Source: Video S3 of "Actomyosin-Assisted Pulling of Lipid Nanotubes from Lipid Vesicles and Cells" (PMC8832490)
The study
The authors build a cell-free motor system from purified rabbit skeletal muscle proteins, in which actin filaments lie on a surface coated with heavy meromyosin (HMM, a truncated myosin II motor) and are supplied with ATP. They test whether it can exert forces on lipid vesicles and on cells.

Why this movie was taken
It is part of the basic description of the motility assay, before any vesicles or cells are added. It shows the condition the authors call "aligned", in which a high concentration (24 µM) of unlabelled F-actin is added along with the labelled filaments. Single panel, confocal microscopy. Orange-yellow signal should be rhodamine-labelled actin (the label named for this assay); the unlabelled filaments are not visible. The bright round spots are not identified. The printed clock runs from 50 to 590 s, apparently about 10 s per frame. A title card overlaps the opening. Scale bar 50 µm. Temperature is not stated for this movie.

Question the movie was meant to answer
How are the labelled filaments arranged and how do they move across a wide field, and does this change over several minutes?

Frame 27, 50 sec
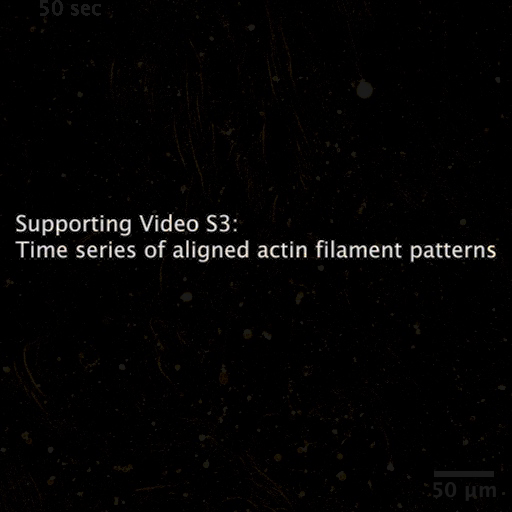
This is a muscle contraction engine taken apart and laid flat. HMM keeps myosin II's two ATP-hydrolysing heads and is fixed to the surface. In such assays, each head binds actin, swings as it releases phosphate and ADP, then detaches when new ATP binds. Many heads acting in turn push a filament along with its pointed end leading, typically at micrometres per second. Here rhodamine-actin reports on a dense, invisible population of unlabelled F-actin. In other high-density motility assays, one collision turns a filament only slightly, so shared paths arise when many filaments collide at once (PMC5489493). The movie asks whether that crowding produces lasting order across hundreds of micrometres.

At 50 s the actin already shows local alignment: in one region, many thin streaks run side by side along nearly the same axis, bending gently together, while elsewhere sparser tracks curve or lie at other angles, so order is not uniform. Several streaks extend for tens of micrometres, longer than typical single filaments, so they are probably bundles or filaments travelling in file. The scattered round bodies, some with actin signal, may be aggregates. The fading title card dims the actin, so its abundance cannot be judged yet, and one frame cannot show movement or polarity.

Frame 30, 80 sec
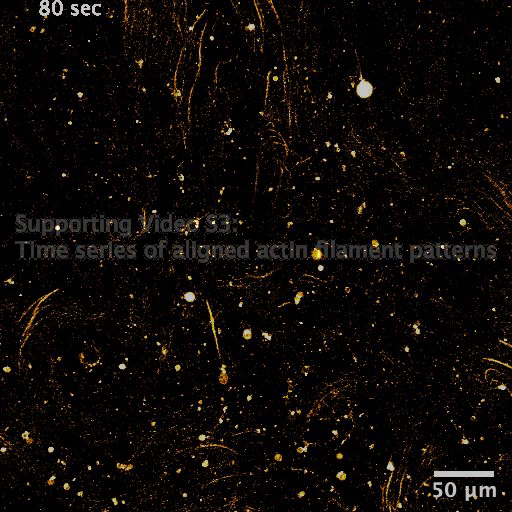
The HMM heads are now visibly propelling actin. Near one edge of the field, a bundle roughly 60 µm long glides along its own length and bends as it goes, with its leading end advancing about 20 µm every 10 s, or close to 2 µm/s. The neighbouring round bodies and the small ring stay in place, so drift cannot explain this. At least two strands travel together and converge toward the leading end, so their filaments probably share polarity, since myosin drives each filament pointed end first.

In the steeply running band, streaks shift and swap between frames while the common axis persists. The lane therefore outlasts its occupants, probably because invisible neighbours guide them. Elsewhere, arcs have appeared or reoriented, so order remains local.

A straight streak about 50 µm long appears between 70 and 80 s, longer than a 10 s glide at that speed, so it may have settled from solution. The fading title card accounts for the overall brightening, which does not indicate polymerisation.

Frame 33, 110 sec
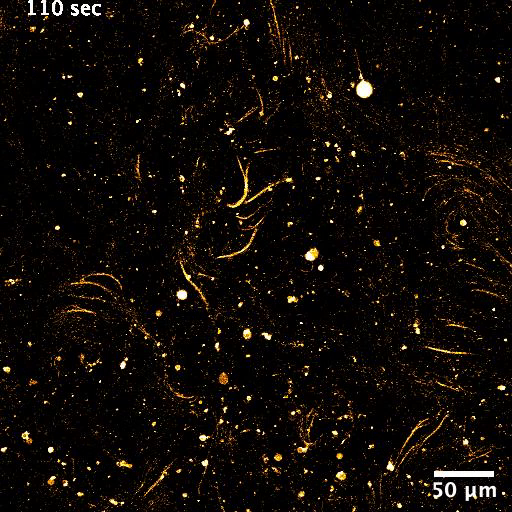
Myosin-driven order is now bending and reorganising rather than settling into one field-wide direction. The left-hand bundle followed earlier keeps gliding at roughly 1-2 µm/s, but its strands have fanned into several nested arcs and its leading end has curled over and turned back down. Near the opposite edge, actin streaks come to lie as concentric arcs around a round body, an incipient swirl; in other dense actin assays, steering collisions among filaments moving on curved paths can produce this.

In the centre, new bright bundles glide down and curve in the same sense, one with two rear strands joining a common front. The straight streak first seen at 80 s glides the opposite way along the vertical axis at about 1.3 µm/s, bending, so HMM is engaging it and polarity differs between neighbouring regions.

My claim that the steep lane outlasts its occupants now holds only in part: one side keeps its axis, while the other has lost its parallel streaks and is crossed by a transverse arc. Invisible neighbours probably guide filaments only while they themselves hold course.

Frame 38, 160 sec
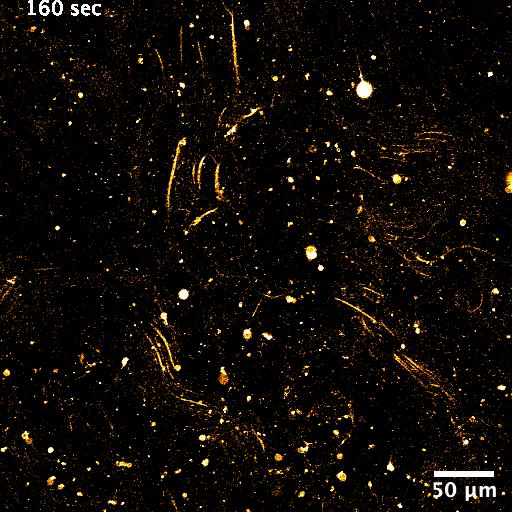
Crowding is now gathering some moving bundles into polar streams, while its swirls prove short-lived. In the centre, one long bundle glides up the field at a steady 2 µm/s, covering about 100 µm. Shorter bundles that were heading down and leftward make a U-turn and end roughly parallel beside it. Their filaments need not flip polarity, since each bundle bends and follows its own leading end. Hidden actin probably helps steer them.

The two-tailed bundle's front coils into a ring about 10 µm wide by 130 s, then opens by 150 s. Heads pushing behind an obstructed tip could cause this, though no obstacle is visible.

The left-hand arcs feed into a parallel, down-running stream. At lower right, two groups glide up and leftward, coming onto a shared diagonal.

The swirl around the round body has broken up, and the steep upper lane has moved away and faded. I overstated lane persistence: order is being rebuilt locally, with no common field-wide direction.

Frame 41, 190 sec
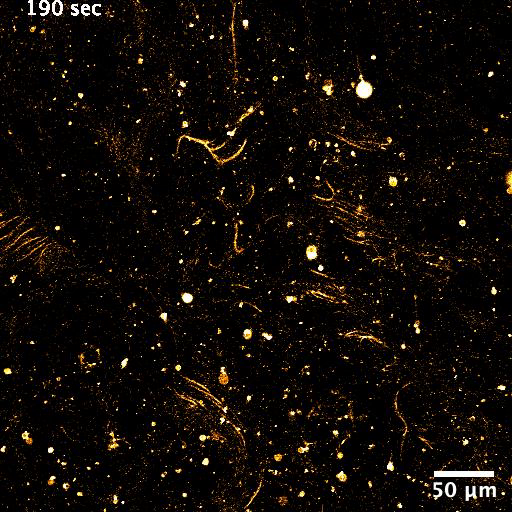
Filament order in the centre is now path-following: where a leading tip turns, the rest of the bundle is driven through the same turn. The long upward-gliding bundle bends sharply over, and by 170 s the neighbouring strands converge on its path. Together they form a zigzag whose corners stay put while the tail shortens toward the first corner at about 1.3-1.6 µm/s and the front advances and forks. HMM probably pushes each segment along its own axis, while trapped or invisible filaments may hold the bends. The parallel central stream I described therefore lasted less than 30 s.

Elsewhere, streams persist longer. The left-hand stream runs down and curves at its front, with followers taking a similar route. At the left edge, several evenly spaced parallel strands appear.

On the right diagonal, the rear group keeps gliding at 1.4-2 µm/s, but the front group's visible tip stays put after 170 s. Either it has stalled, or filaments are leaving it too dimly to see.

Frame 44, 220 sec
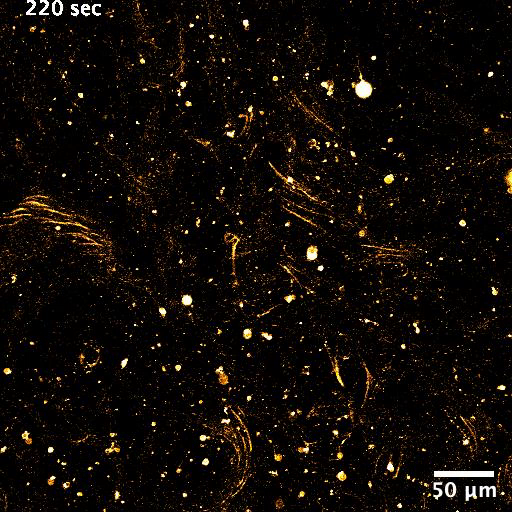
HMM is now driving a whole array of actin strands through the same turn. At the left edge, the evenly spaced strands glide up and rightward, then arch over and head down, their front advancing at about 1.5 µm/s. Rear strands still tilt upward while leading ones descend, so each bends along a shared curved route. Invisible actin probably helps hold their spacing. The lower-left stream also turns clockwise, now as nested arcs, at a similar speed.

On the right, several groups glide up and leftward at about 1.5 µm/s, two of them steepening together. The apparent front-group stall was therefore probably temporary or a visibility effect.

Smaller structures remain unstable. The zigzag drains away, leaving dim remnants, and a central bundle coils into a ring about 12 µm wide by 200 s, then largely opens into a straight strand. Farther right, one bundle separates into two strands; both run down, so they probably share polarity and their leading tips were simply steered apart. Order is thus widening within streams, while directions still differ between regions.

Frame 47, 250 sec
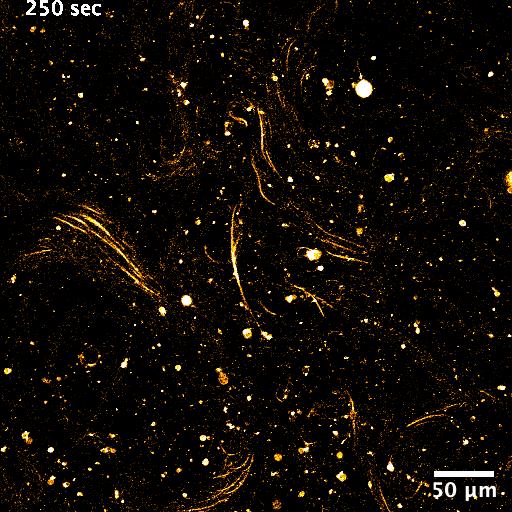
Streams are now straightening and recruiting followers as they glide. The left-hand array advances about 50 µm at roughly 1.5 µm/s; its arched, staggered strands straighten and link into a few long, bright strands down a shared diagonal. The array keeps about the same overall width, so its strands are lining up rather than being squeezed together. Steering contacts with one another and with unlabelled actin probably align them. Another group follows from the left edge on a lower track.

Right of centre, successive groups heading leftward bend upward in turn at about 1.5 µm/s, as if guided along one curved route. This turn is clockwise, like those of the left array and lower stream, but the lower-right group turns anticlockwise, so the field has no single handedness.

The central coil opens completely into a roughly 110 µm bundle whose visible ends extend in opposite directions, suggesting mixed polarity or newly joined filaments.

The two down-running strands converge again, as expected if only tip steering had briefly separated them.

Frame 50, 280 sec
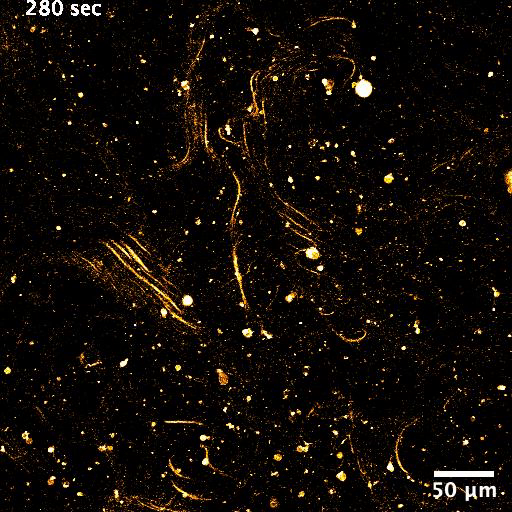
HMM is now driving successive bundles round a long shared bend. Right of centre, groups heading leftward turn up at about 1.6 µm/s, while earlier groups at the top have arched over to the right, one front curling down near the large round body. Hidden actin probably holds this route open for followers. Beside it, a short bundle, which had curled anticlockwise just before, turns clockwise through about three quarters of a circle in 30 s. Its handedness is therefore not fixed, so local contacts more likely set its curvature than its own shape.

Left of this route, strands arriving from two sides merge into one upward stream, so their filaments probably share polarity.

The long central bundle thins and gaps: its upper part bends and moves up, while the lower part barely moves. This favours joined populations with different or balanced polarity over a single polar bundle.

The left array glides on at about 1.5 µm/s, passing round bodies, with its bright strands still parallel and separate. The lower stream has broken into scattered short arcs.

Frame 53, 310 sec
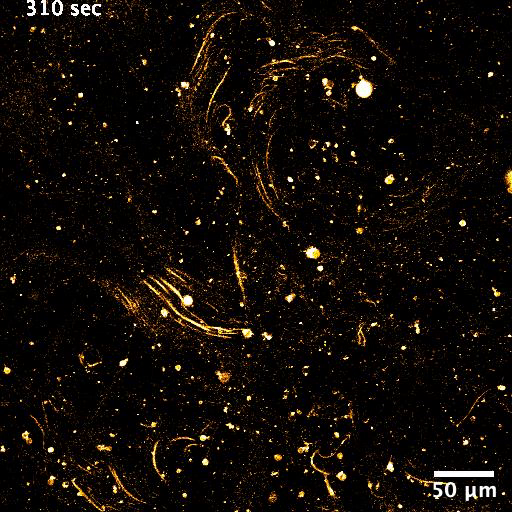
Myosin-driven streams are joining into a wide bend in the upper field. Along the shared route, followers still turn up while those ahead arch rightward in many parallel strands. The leading bundle passes the large round body and heads down at about 1.5 µm/s. The merged stream to the left now curves clockwise too, nesting outside this route, so neighbouring streams are aligning their turns, probably through dense unseen actin.

The left array glides on at about 1.4 µm/s but now bends anticlockwise, from a diagonal to nearly horizontal. It turned clockwise earlier, so turning sense is not a fixed property of its filaments; local neighbours or tip deflection more likely set it.

The long central bundle has split: its upper part glides up and leftward, leaving a gap of about 50 µm, while its lower part stays put. This supports joined populations, the stationary one being balanced in polarity or trapped. Farther right, a short arc coils and crumples into a tight kink, showing that order still fails locally.

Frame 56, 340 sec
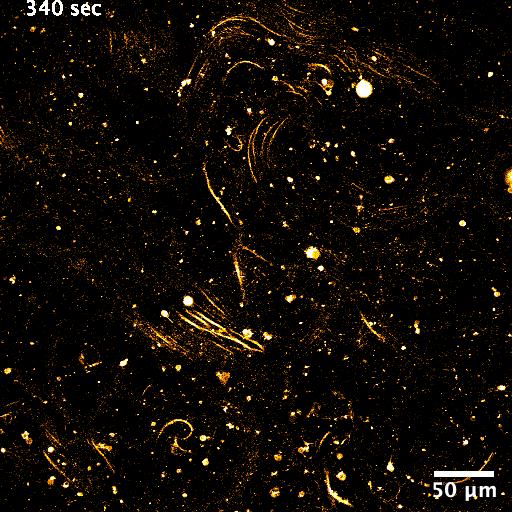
Filament bundles are now reversing course by steering rather than by running backwards. The mobile upper half of the split central bundle hooks anticlockwise at its front by 320 s. It then heads back down at roughly 2 µm/s, nearing the lower half, which still has not moved. HMM only drives filaments pointed end first, so this U-turn needs no polarity change.

The wide upper bend is joining its two nested streams: the outer one crests and descends rightward beside strands of the inner route, together passing above the large round body. The last followers turn up at about 1.4 µm/s on a tighter curve, with few visible behind them.

The left array straightens back to a diagonal. Its rear keeps 1.4 µm/s, but its visible front advances at only about half that, so the bundles shorten, perhaps because leading filaments are dispersing or are slowed near the round bodies there.

The tight kink opens into a streak roughly 25 µm long, so that local failure was reversible.

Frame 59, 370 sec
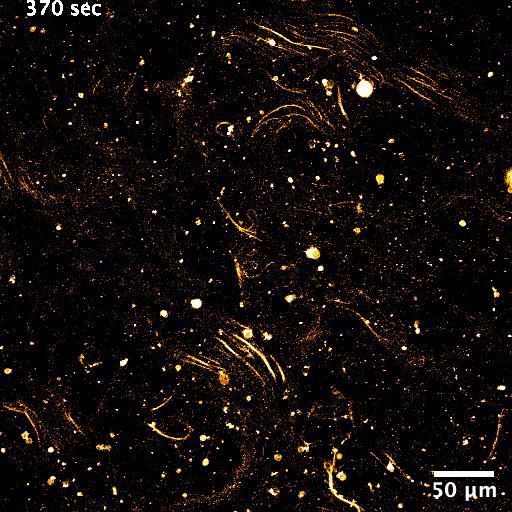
The dense actin is again steering whole groups of filaments through shared turns. The left array, whose front had slowed, now glides past the round bodies at about 1.1-1.3 µm/s, and its strands bend clockwise together from a diagonal toward straight down. Last time it turned anticlockwise.

In the upper field, the last followers crest and arch rightward on a tight inner path, their tails rising at about 1.3 µm/s. The outer bend's left limb has emptied of labelled actin as its occupants moved on.

The mobile central bundle hooks at its front, then frays into diverging strands while its tail advances at about 1 µm/s. Heads are probably pushing filaments into a front that is held or misdirected. The lower bundle stays put and dims.

Two round bodies shift about 7 µm in different directions while others stay fixed, excluding drift. One moves along the array's heading, so gliding actin may be dragging loosely attached material.

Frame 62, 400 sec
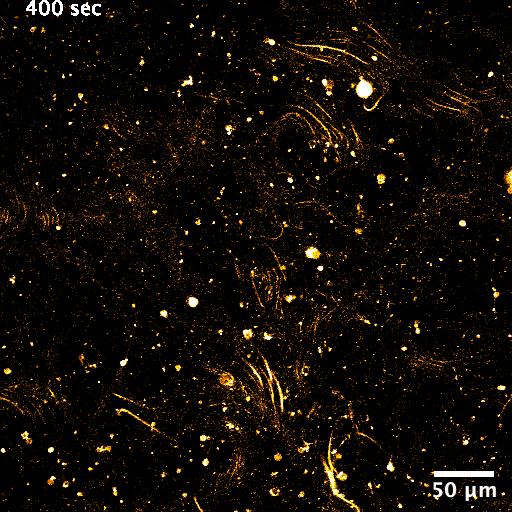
Myosin-driven actin is recovering local order where it frayed. In the centre, the diverging strands and small loops pass through a tangle and by 400 s form several nearly parallel strands running down. Neighbours, including hidden actin, probably redirect the loose filaments as heads keep pushing them.

The left array turns further toward straight down. Its main visible front slows from about 1.5 to 0.5 µm/s while its tails keep about 1.1 µm/s, as does the bright strand in the upper stream. A failure of ATP supply would slow tails too, so crowding ahead or leading filaments becoming too dim to see fits better.

To its lower left, a U-shaped bundle glides up and leftward, its trailing hook straightening, while a shorter bundle swings round to lie parallel. They head roughly opposite to the array's earlier course, so headings remain regional. At lower right, by contrast, a bundle that has kept its place since about 320 s thickens as more strands come to lie along it, probably because filaments are caught there or their polarities balance.

In the upper field, one bundle curls clockwise around the large round body, probably deflected by it or by unseen filaments, while the stream ahead flattens and bends anticlockwise.

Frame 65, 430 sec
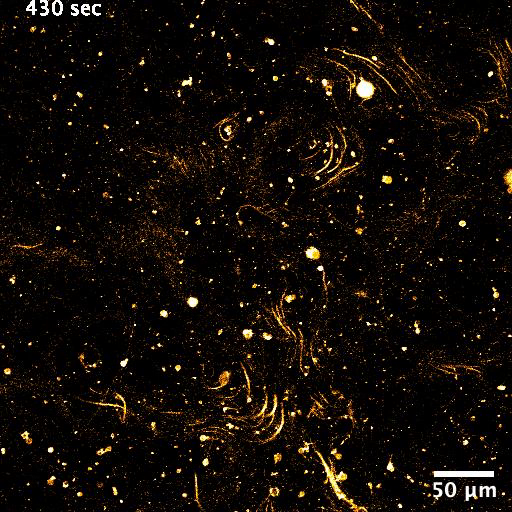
HMM-driven streams are now curling into nested turns. The left array's bright tails glide down at about 1.2 µm/s while its fronts sweep clockwise toward the left. Dimmer strands already run leftward beyond the bright ones at 410 s, so the slow visible front was probably filaments turning and fading from view, not a general stall. A faint group from below appears to bend left and join them, suggesting opposing streams can align by steering onto a common exit.

In the upper field, the last followers have gone over their crest and now curve down and back leftward, making an open swirl. Hidden actin probably maintains this curvature. The recovered central strands glide down at roughly 1.5 µm/s through a shared S-bend.

Smaller turns remain unstable. The bundle hooked around the large round body tightens and then largely disappears, while the lower-left bundle's front coils by 410 s and opens into an arc by 430 s. Local order is therefore growing and failing side by side.

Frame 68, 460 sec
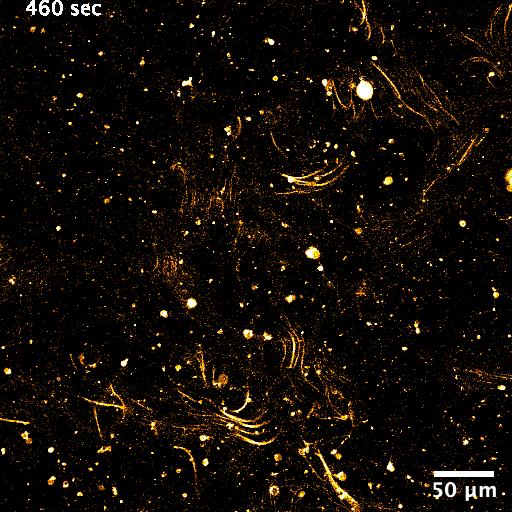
HMM is now carrying whole streams through their turns rather than only their fronts. The left array's bright tails sweep clockwise at about 1 µm/s, so its strands now run leftward and slightly up, and a shorter bundle bends in behind them. This supports turning, not stalling, as the cause of the slow visible front. A separate bundle rising from below hooks left just short of this exit; it has not merged, so whether the two will align is open.

The upper swirl also rotates clockwise at about 1 µm/s, and a thin arc on its far side suggests that some filaments may be closing a loop. On the right, the stream that had bent anticlockwise turns clockwise and straightens into a down-left diagonal.

The central strands split: dim leaders continue down and rightward, while brighter followers curve left, so followers do not always keep the leaders' path. The thick lower-right bundle stays nearly fixed, as it has for over two minutes, and no longer grows brighter while its neighbours glide, suggesting trapping or balanced polarity rather than exhausted ATP.

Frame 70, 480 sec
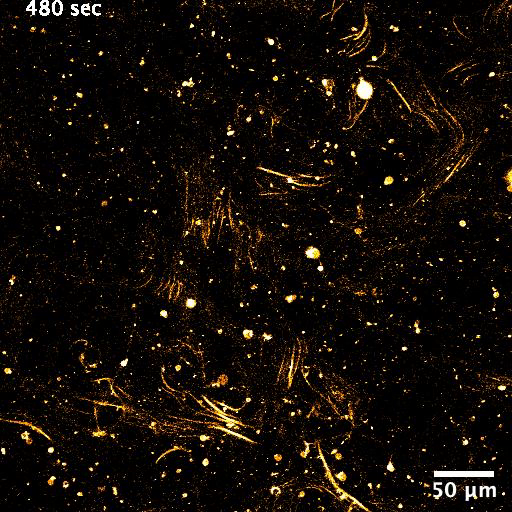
HMM is moving long files of actin round shared bends, while other groups drift apart. In the right-hand stream, followers running down and rightward now meet the earlier diagonal in one continuous clockwise bend, with a bright tail advancing at about 1 µm/s. Their route persists as its occupants change, probably because unseen actin holds it. Left of centre, many parallel strands glide down behind a smaller group at roughly 1-1.3 µm/s.

The left array's tails straighten and follow at about 0.8 µm/s, but its fronts diverge: upper ones hook upward while dimmer ones run on leftward. The bundle rising from below completes an anticlockwise U-turn, running down and leftward beside the array's exit instead of joining it, so nearness alone does not make streams align.

The upper swirl's bright strands straighten as they glide leftward at about 1 µm/s, and its thin far arc loses definition, weakening my suggestion of a closing loop. The lower-right bundle thins but largely keeps its place.

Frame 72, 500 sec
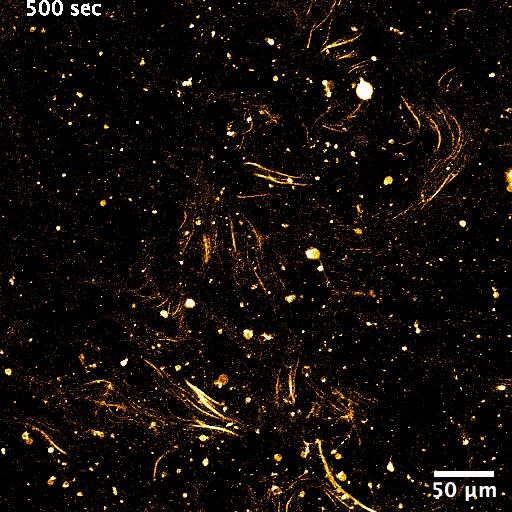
HMM is now fanning one stream apart. The left array's upper strands glide up and leftward as a straightened diagonal at about 1 µm/s, while its lower tails continue more nearly leftward at about 0.8 µm/s, and a gap opens between them. Followers may be repeating the split begun by the diverging fronts.

Left of centre, the down-running parallel strands fan apart, some leaning left and others right, so shared heading does not guarantee cohesion. By contrast, the right-hand bend rounds into nested clockwise arcs, with a streak curling along a tighter inner path, which supports steering by unseen neighbours.

At the far left, a bundle glides down and rightward, roughly opposite the array, so headings remain regional. The thick lower-right bundle still holds its place.

Most tracked speeds are now 0.6-1.2 µm/s, against 1.4-2 µm/s early on. The array's own tails have slowed step by step, from about 1.5 µm/s at 230-310 s to 1.15 by 400 s and 0.75 since about 470 s. Partial ATP depletion with ADP build-up, motor damage or denser crowding could each contribute.

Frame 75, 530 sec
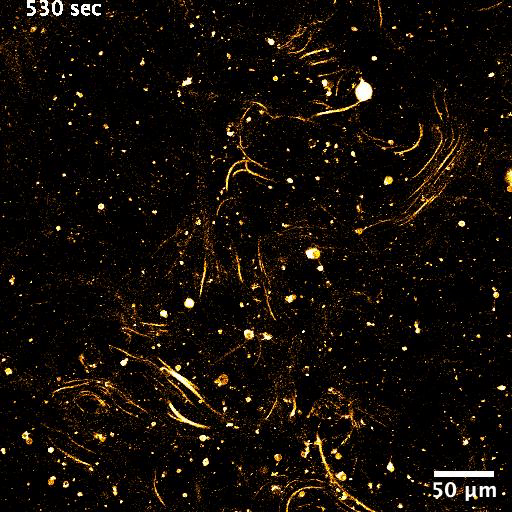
HMM is now bending neighbouring streams in opposite senses. The left array's bright bundles keep gliding up and leftward at about 0.8 µm/s, and the lower one curves clockwise, toward the upper diagonal, so the followers are not extending the split. The smaller group that ran down ahead of the central strands has turned clockwise and now lies just above the array, heading the same way. The dimmer strands ahead of the array instead arch anticlockwise over the top of nested arcs, an incipient swirl. Hidden actin may help hold that curvature, since the arcs are spaced apart yet turn together.

In the upper field, a bundle moving leftward swings anticlockwise until its front points down, although the swirl it came from had turned clockwise. In the right-hand stream, outer strands straighten into a diagonal while the inner streak curls clockwise to face left, so turning varies even within one stream.

The central down-running strands thin to a few separate streaks at about 0.8-0.9 µm/s. Speeds have not clearly fallen further, so if ATP is being depleted, the effect is gradual. The lower-right bundle still holds its place.

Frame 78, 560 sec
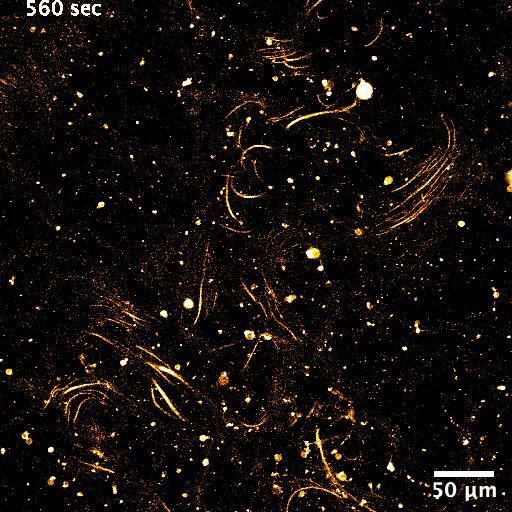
HMM is now driving neighbouring groups through tighter turns at little-changed speed, still with no common heading. The left array's bundles glide up and leftward at about 0.8 µm/s, as before, and the lower one straightens more nearly parallel to its neighbour, although one strand bows away from it. The arcs ahead continue anticlockwise until several fronts point down, and their inner coil has opened, so what I called an incipient swirl looks more like a shared U-turn.

In the upper field, two followers also bend anticlockwise on separate radii after dim leaders that now run rightward, suggesting that hidden actin guides the turn without fixing one track. A bundle beside the large round body advances at about 0.8 µm/s while its rear hardly moves, so filaments may be sliding apart or joining from behind.

The central strands diverge at 0.8-1.1 µm/s. No general slowing is visible in this interval, which argues against ATP running out quickly; the cause of the earlier slowing remains open.

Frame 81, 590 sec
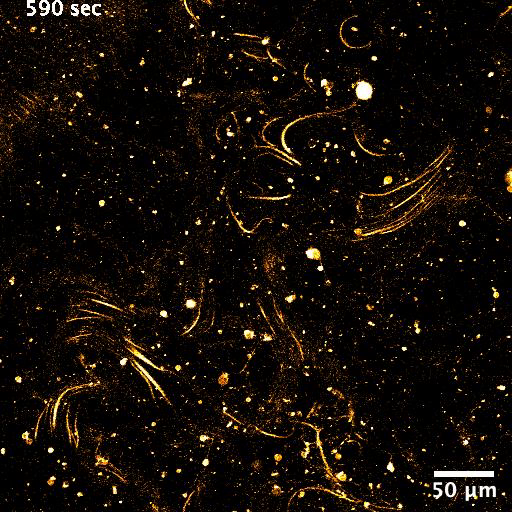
HMM is still sending followers into turns that earlier filaments took, which supports the shared U-turn reading. Above the left array, its upper front and the strands that came down from the centre fan leftward and bend anticlockwise like the arcs ahead, whose fronts now run down. The bright bundles behind close up at their fronts while gliding at about 0.8 µm/s.

Beside the large round body, a bundle's front turns anticlockwise from leftward to down and rightward at about 0.9 µm/s. Its rear stays put and thins as the bundle lengthens to roughly 90 µm, favouring filaments sliding apart, perhaps with some held near that body. In contrast, the right-hand stream curves clockwise at 0.8-1 µm/s, and a lone bundle above it curls clockwise into an open ring.

Central strands fall to about 0.4-0.6 µm/s while the other streams hold their speed, so this late slowing is local; crowding or trapping fits it better than a shared loss of ATP. Over nine minutes, "aligned" has meant local, continually rebuilt streams without a field-wide heading.

